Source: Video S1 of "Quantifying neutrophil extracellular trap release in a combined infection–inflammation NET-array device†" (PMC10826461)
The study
The authors place primary neutrophils from healthy human donors in an open array of microwells, with or without motile Pseudomonas aeruginosa PAO1 and inflammatory mediators, and measure release of neutrophil extracellular traps (NETs, extruded chromatin) cell by cell.

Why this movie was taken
It is the main live/dead time-lapse, showing 5 × 5 wells per condition. Each well has a round chamber (42 µm wide) and four narrow side loops (100 µm long, channel 2 µm wide). Blue: Hoechst 33342, live neutrophil DNA; orange (can look yellow in the overlay): Sytox orange, dead cell DNA; green: PAO1-GFP; well outlines are also visible. Conditions are listed as A neutrophils alone; B 20 nM PMA (chemical stimulant); C PAO1; D PAO1 + 20 nM LTB4; E PAO1 + 20 ng/mL TNF-α; F PAO1 + 50 ng/mL IL-6. They appear to play in turn after title cards; the last frame is presumably F. 20×, 37 °C, hourly imaging over 6 h, clock in hours. Scale bar 100 µm.

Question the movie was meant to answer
How do the DNA signals change over time in each condition, and do chambers and loops differ?

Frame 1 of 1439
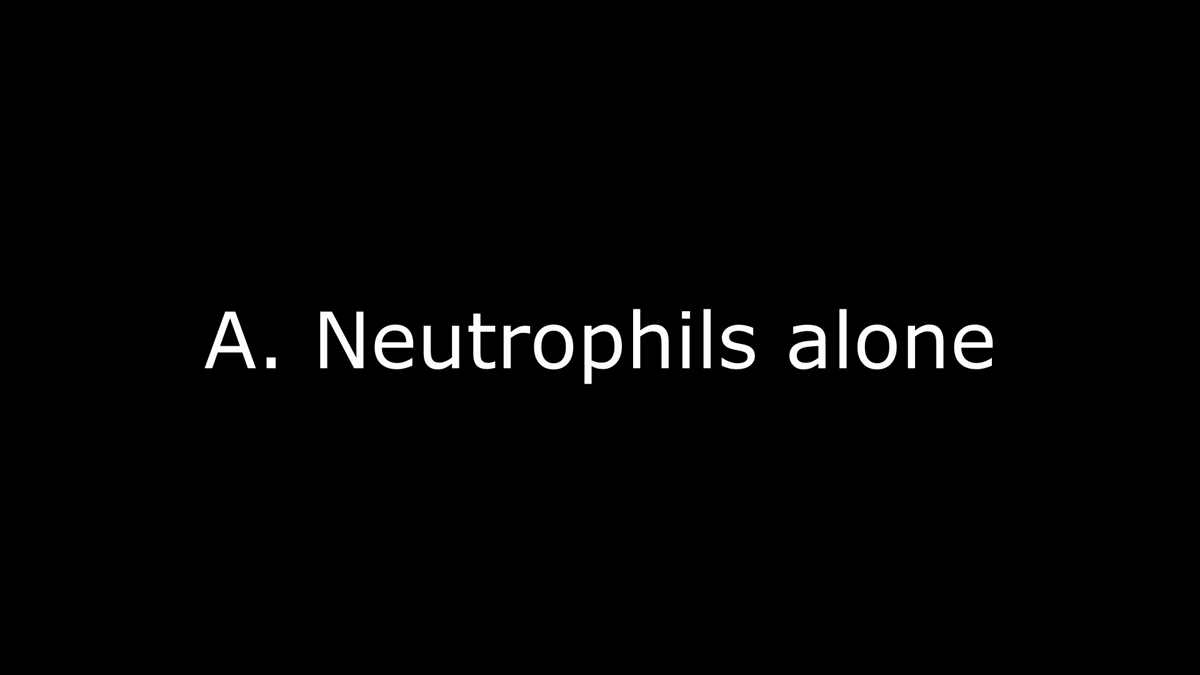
Neutrophils are short-lived white blood cells that crawl toward infection and kill microbes by engulfing them, releasing granule contents or, as a last resort, casting out their chromatin as neutrophil extracellular traps (NETs). In the classical route known from other work, PMA activates protein kinase C and the NADPH oxidase; elastase then helps loosen the chromatin, and the nuclear and plasma membranes rupture over a few hours. PAD4, often added to this scheme, was not needed for PMA-induced NETs in human neutrophils in one inhibitor study (PMC5496738).

The two dyes follow that loss of integrity. Hoechst enters intact cells and marks their nuclei, whereas Sytox reaches DNA only once the plasma membrane fails. Sytox therefore reports death or exposed DNA, and only spread, extended signal would argue for a NET over simple necrosis. Motile PAO1 supplies a living threat, while LTB4, TNF-α and IL-6 mimic inflammatory signals that may prime the response. If the loops really are 2 µm wide, a neutrophil could enter one only by squeezing its lobed nucleus, whereas bacteria and loose DNA could pass more easily; the wells themselves have to show whether that holds.

No cells are visible yet: this card only introduces the unstimulated control. Its neutrophils will set the baseline for spontaneous death and for any effect of confinement, and I would expect mostly Hoechst-positive, Sytox-negative nuclei at the start.

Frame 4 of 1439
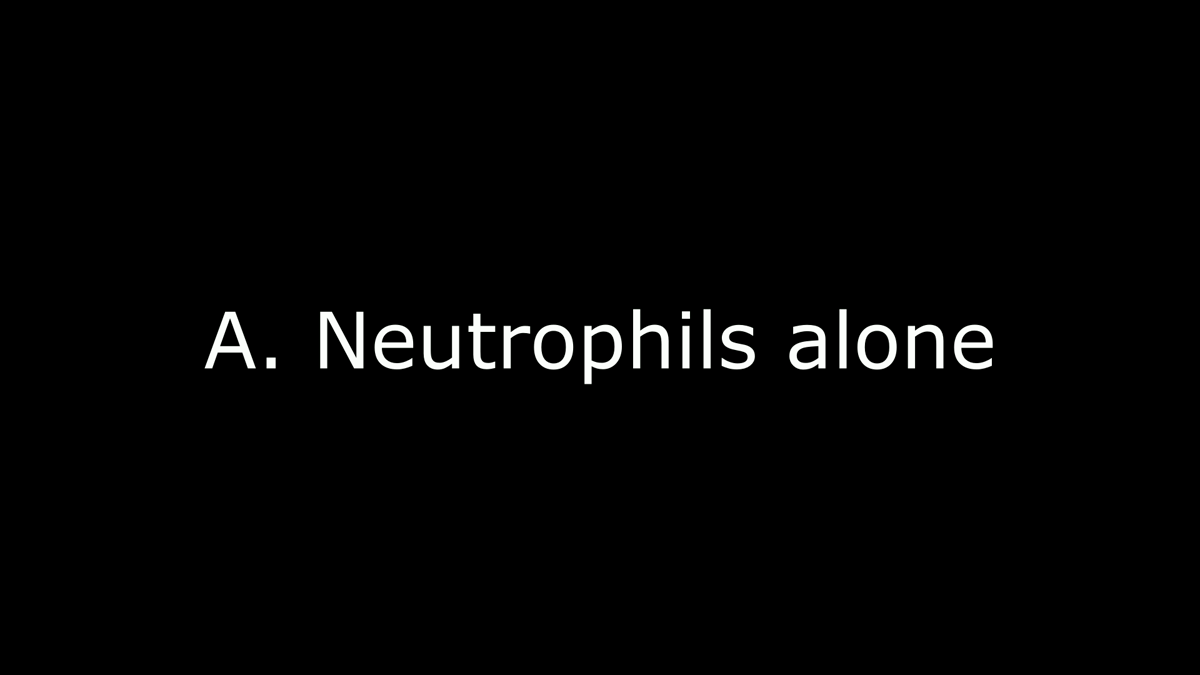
The unstimulated neutrophils have not come into view yet; the title card for condition A is still showing, so this interval carries no information about their survival, their chromatin or their entry into the loops. No experimental time has passed either, and the expectation of mostly intact, Sytox-excluding nuclei at the start remains untested.

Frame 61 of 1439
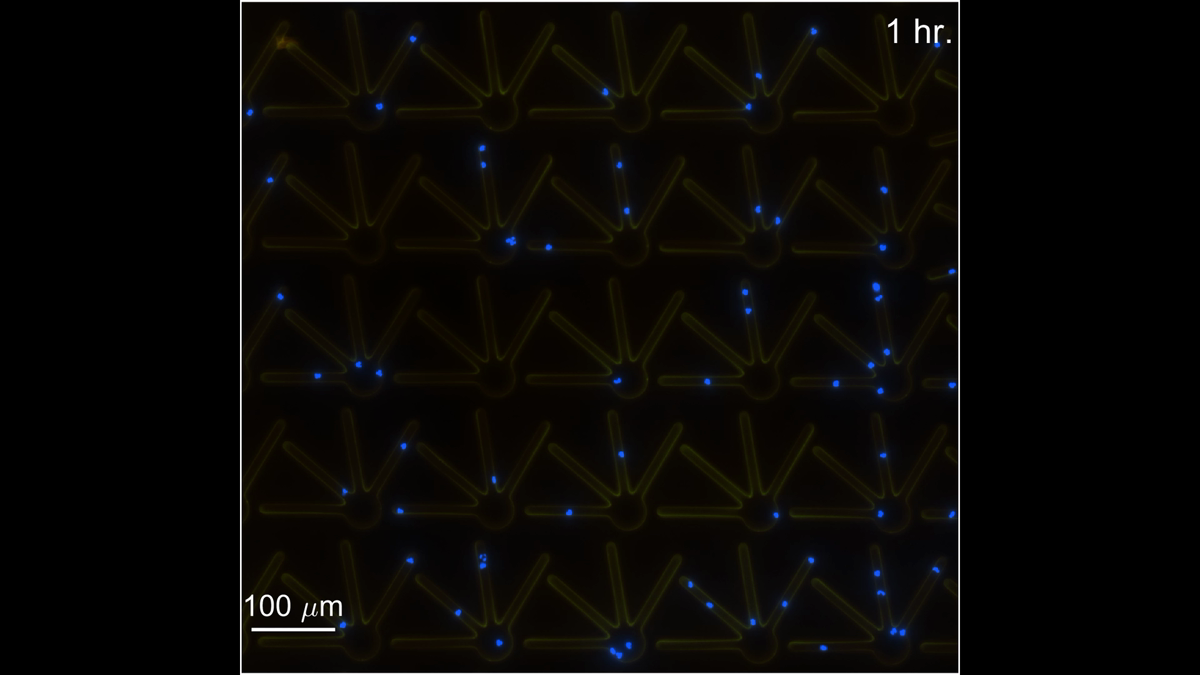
The unstimulated neutrophils are intact and resting at 1 h: nearly every nucleus is compact, Hoechst-positive and free of Sytox, so their plasma membranes still exclude the dye and their chromatin remains packed. Several nuclei show the clustered lobes of a mature neutrophil, and none has swollen or spread as in NET formation. One loop nucleus looks split into several small dots, which could be separated lobes, overlapping cells or early apoptotic fragmentation. A faint, diffuse orange patch near one loop end could be Sytox on DNA from an already dead cell, or debris.

About three quarters of the roughly 60 cells already occupy loops, alone or in small groups. Because the array is open, they may have settled there rather than crawled in. Against the scale bar the loops are roughly 10 µm wide, not the quoted 2 µm, and the nuclei inside are not stretched. Confinement is therefore mild, with no visible toll on survival yet.

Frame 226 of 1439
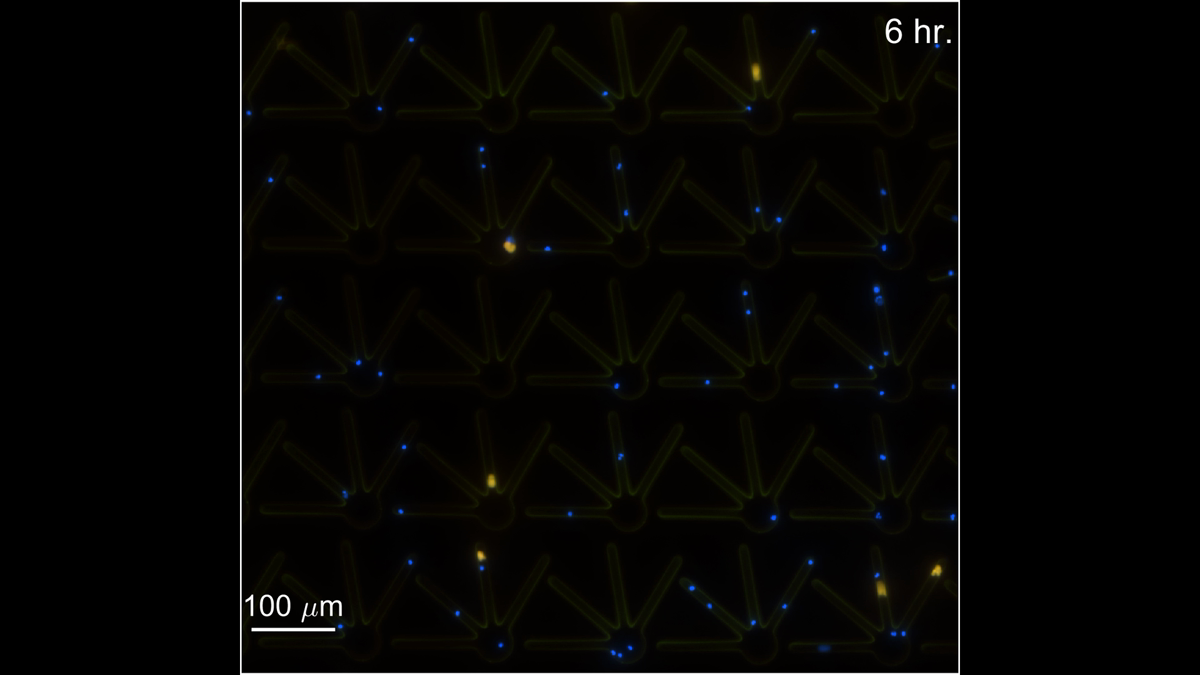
Most unstimulated neutrophils keep their membranes intact to 6 h, with a late minority dying. No cell gains Sytox through 3 h; three sites are positive at 4 h, five at 5 h and six at 6 h, among roughly 60 nuclei. The survivors barely change position between hourly images, as expected without a chemoattractant, which favours settling over crawling into the loops.

Several dead cells show chromatin spread to about 20 µm along the loop and filling its width, where a compact nucleus had been. That is consistent with spontaneous NET-like decondensation, though necrotic swelling could look similar. Two other loop nuclei turn diffuse in Hoechst while still excluding Sytox; in NETosis studied elsewhere, chromatin can swell before the membrane ruptures. The dot-like nucleus noted at 1 h lies where compact Sytox signal appears by 5 h, so apoptosis followed by membrane failure is plausible there.

Five of six sites are in loops, but so are many of the cells, so this alone does not show that confinement kills.

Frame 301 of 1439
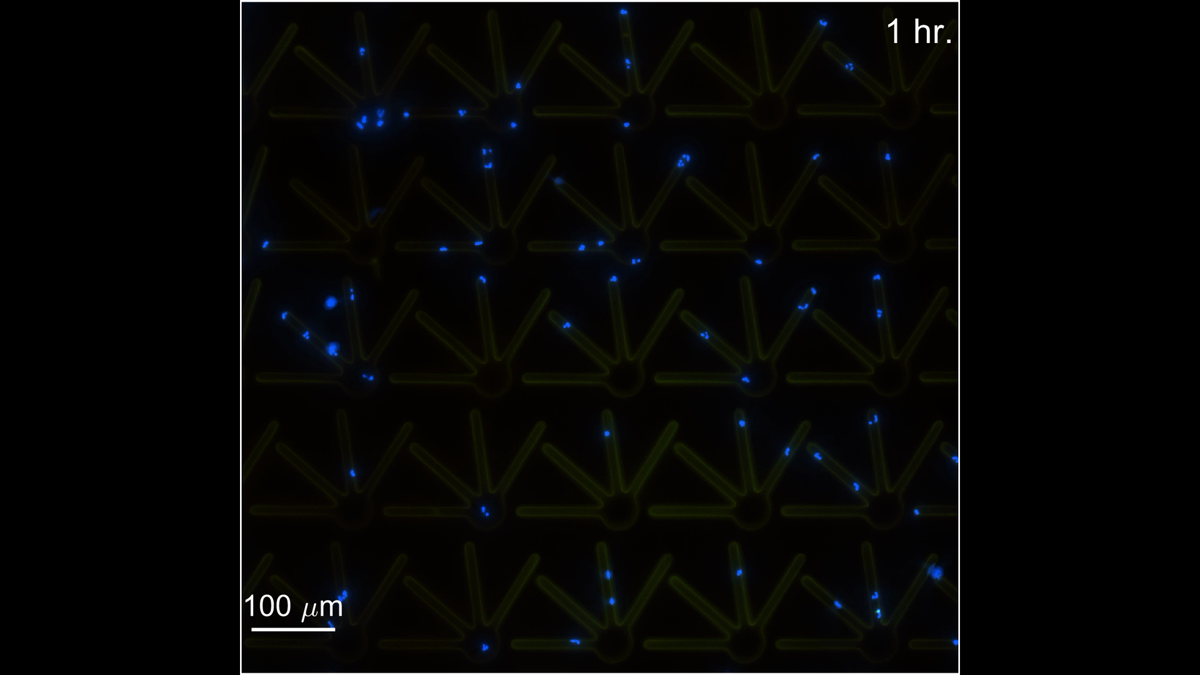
These neutrophils are a fresh, PMA-treated population, not the dying control cells recovering. At 1 h they are still alive: among roughly 60 nuclei, none shows clear Sytox signal, so their membranes still exclude the dye. Many nuclei are visibly lobed, with two or three separate Hoechst dots, so chromatin is mostly packed and the lobes have not merged.

This quiet start does not mean PMA has failed. In other work, PMA triggers protein kinase C and the oxidative burst within minutes, but chromatin loosening and membrane rupture follow over hours. Those early steps are probably under way, but neither dye reports them.

A few Hoechst patches are larger and hazier, some apparently outside the wells. They could be early swollen nuclei, but cells lying above the focal plane would look the same. One loop nucleus has an unusually pale, bright spot, too ambiguous to call death. Chambers and loops do not yet differ visibly in survival.

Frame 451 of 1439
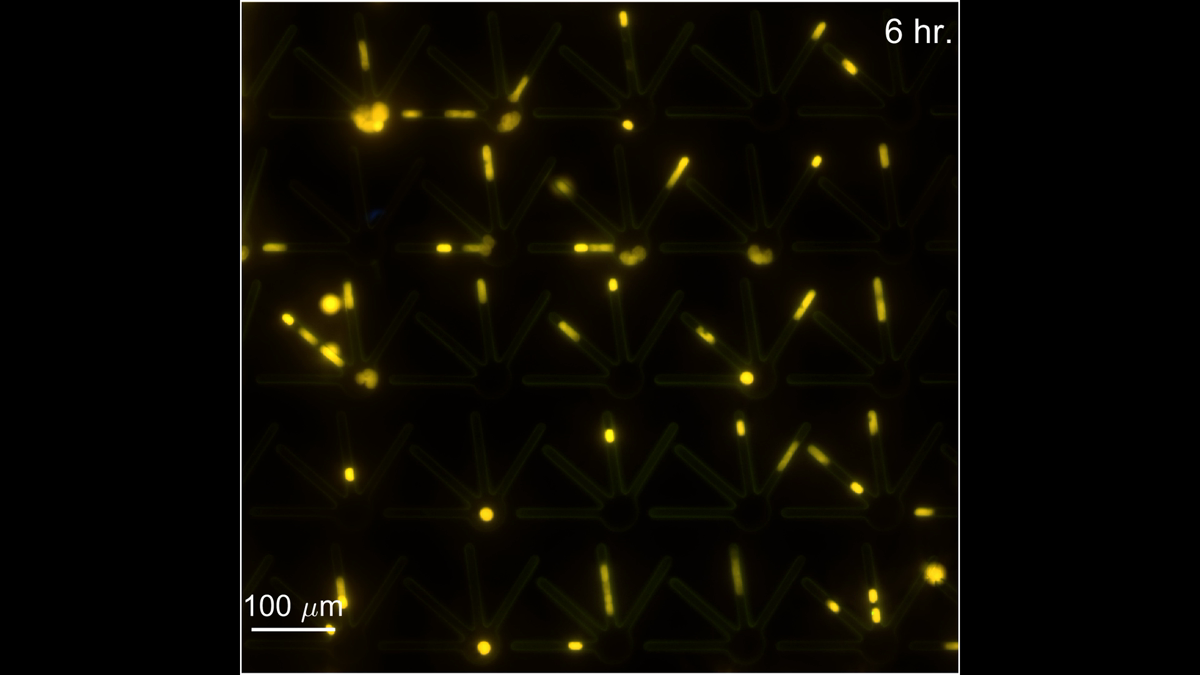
PMA drives almost the whole neutrophil population through a roughly synchronous lytic death. About five sites are Sytox-positive at 2 h, most by 3 h, all but a few by 4 h, and by 6 h only one dim, hazy Hoechst patch remains, whereas most controls survived. A lag followed by a rapid sweep fits the slow PMA pathway.

Some nuclei lose their lobes and become pale and diffuse in Hoechst an hour before gaining Sytox, so chromatin probably loosens before the membrane fails, as in NETosis. Fading Hoechst afterwards need not mean lost DNA, since Sytox may displace or outshine it.

The DNA stays where each cell sat. In chambers it forms round spots or lobed clouds, up to about 30 µm across for one or two cells and about 40 µm where a clump of neighbouring cells merges. Loops mould it into channel-filling rods: one reaches roughly 45 µm from a single nucleus, and a longer one joins two. A chamber cell still spreads between 5 and 6 h, after rupture, its Sytox area growing by about 40% as it dims, which favours NET release. Compact Sytox-positive spots may be swollen nuclei without extrusion. Both compartments die on a similar schedule.

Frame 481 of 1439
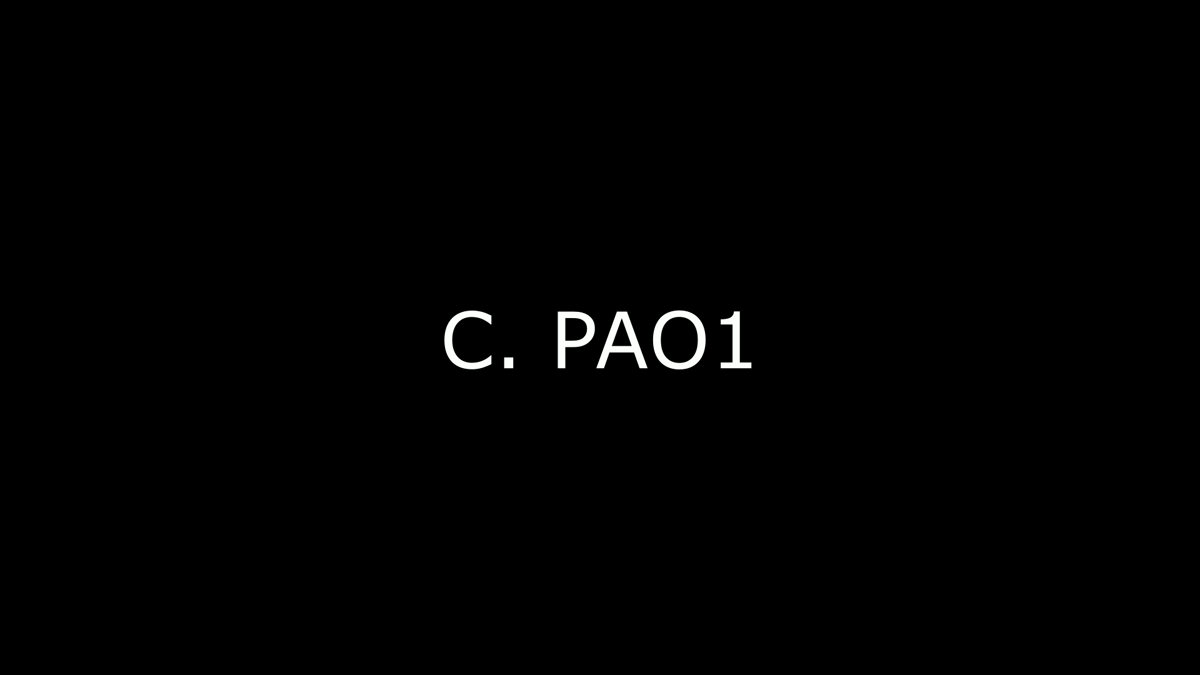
No neutrophils or bacteria are visible yet: this card replaces the PMA-killed population with a new one facing live PAO1, so it says nothing about how those cells respond.

The stimulus now changes in kind. PMA enters every cell and activates protein kinase C directly, which fits the near-synchronous death just seen. PAO1 must reach each neutrophil and be sensed, and it can be engulfed, or it can multiply and fight back. In other work, flagellar motility promotes NET release by *Pseudomonas*-exposed neutrophils, while type III secreted toxins such as ExoS and ExoT blunt phagocytosis and the oxidative burst.

I would therefore guess at patchier, less synchronous death than with PMA, depending on where bacteria gather. Sytox alone will not separate NETs from toxin-driven lysis, and it can also stain dead bacteria or their released DNA. Spread chromatin and its timing relative to PAO1-GFP growth will matter most.

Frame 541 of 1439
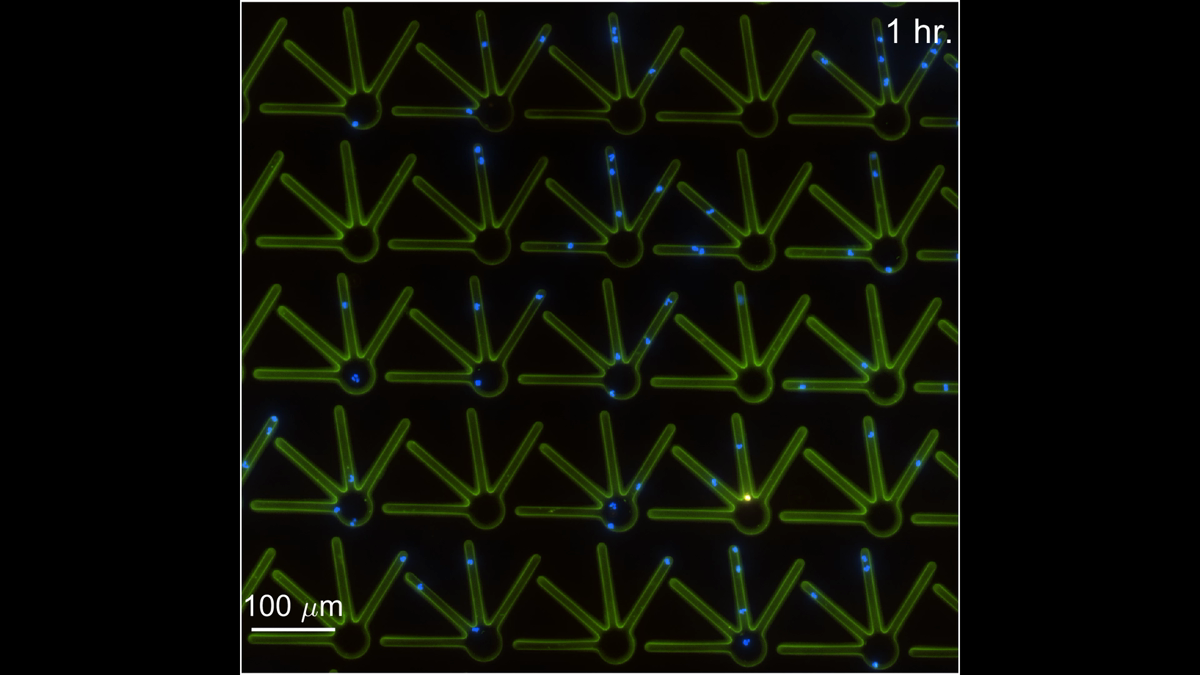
Neutrophils exposed to PAO1 are still almost all alive at 1 h. Of roughly 60 nuclei in chambers and loops, nearly all are compact, Hoechst-positive and Sytox-negative, and several keep separate lobes, so neither toxin-driven lysis nor NET release is widespread. One compact, very bright spot at a loop mouth is probably an early dead cell. It is too small and rounded to suggest extruded chromatin, and its pale yellow could also include GFP from attached bacteria, or be debris. One loop nucleus looks hazy in Hoechst without Sytox, either early decondensation or a cell out of focus.

The bacterial load looks low: only scattered GFP specks, plausibly single PAO1 or small groups, lie in a few chambers, including beside lobed nuclei. The glow of the well outlines could hide more bacteria in the loops. Bacteria and neutrophils have probably begun meeting, with uptake and signalling under way, but these markers do not show that. The patchy death I predicted remains untested.

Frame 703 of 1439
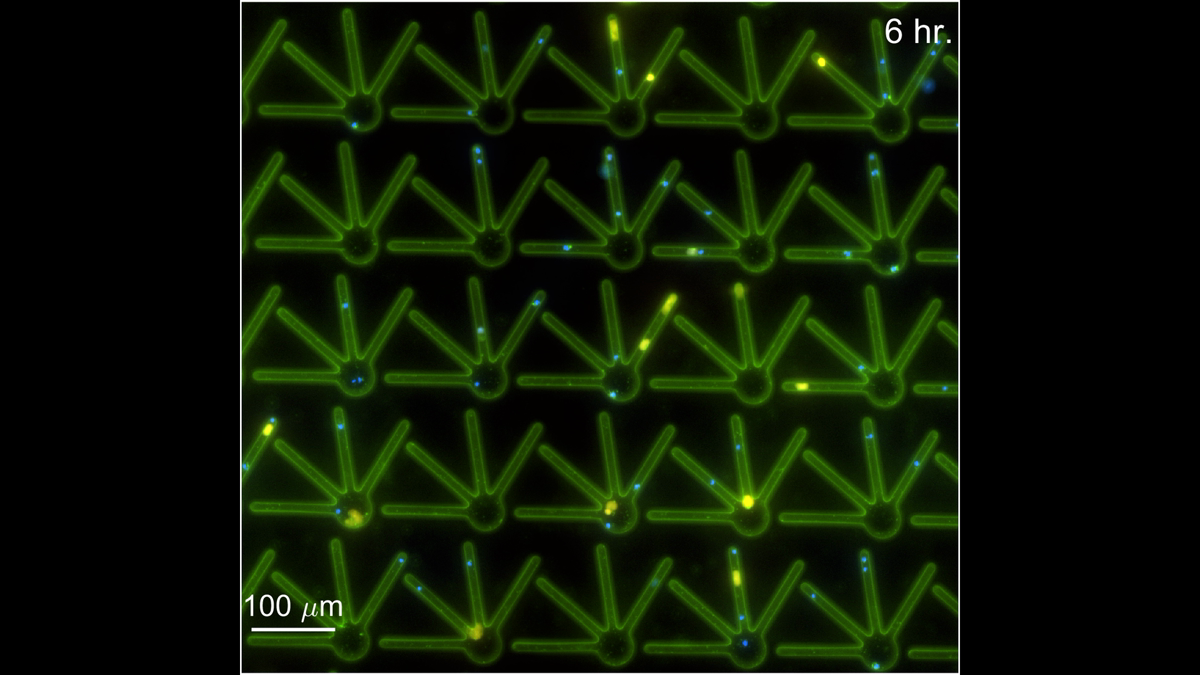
PAO1 first sets some neutrophils moving, then kills a growing minority one by one, supporting the patchy death I predicted. About a fifth of intact nuclei change position by more than 6 µm between 1 and 2 h and again by 3 h, against a few per cent in controls, then nearly all stay put. That suggests crawling that stops, though some may have left focus.

Sytox-positive sites rise from one at 1 h to two at 2 h, five at 3 h, about eleven at 5 h and fourteen at 6 h, roughly a quarter of the cells: more than unstimulated, far fewer than with PMA. In one loop a nucleus becomes Sytox-positive while its close neighbour stays intact, so each cell's own bacterial encounter or readiness probably matters.

The nucleus that was hazy at 1 h spreads and pales at 2 h, then gains Sytox by 3 h, favouring early decondensation. Another loop cell's chromatin lengthens after rupture into a channel-filling rod of about 25 µm, which supports NET release; chamber cells form irregular clouds. Compact spots could be toxin-driven lysis, and in other work PAO1 can decondense neutrophil DNA with incomplete extrusion (PMC11984736).

GFP specks in the chambers multiply up to 3 h, and some coincide with still-intact neutrophils, suggesting attachment or uptake. The rising GFP haze probably reflects bacterial growth, though display scaling could contribute. Most dead cells lie in loops, but so do most neutrophils.

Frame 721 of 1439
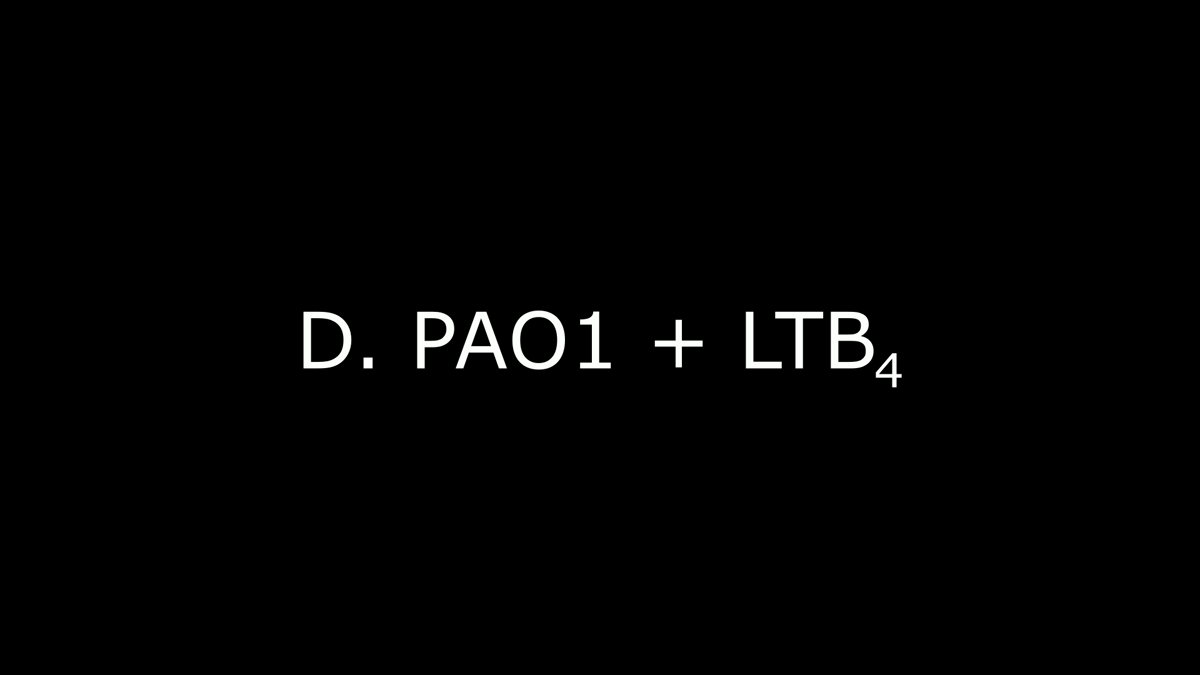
No neutrophils or bacteria are visible yet: this card replaces the PAO1-only population with a new one that meets PAO1 plus LTB4, so it shows nothing about how those cells respond.

LTB4 is a lipid that activated neutrophils themselves release to recruit others. In other work, it acts through the G-protein-coupled receptor BLT1 to drive chemotaxis and swarming, and it primes phagocytosis, degranulation and the oxidative burst. Added throughout the medium, it should give little direction, so any extra movement would more likely be random crawling, and the receptors may desensitise.

The outcome could go either way. Primed cells might release NETs sooner, or engulf and kill PAO1 better and so limit bacterial growth and toxin-driven death. The useful comparison is PAO1 alone, where about a quarter of cells became Sytox-positive by 6 h. The listed conditions include no LTB4 without bacteria, so any difference could not be credited to priming alone.

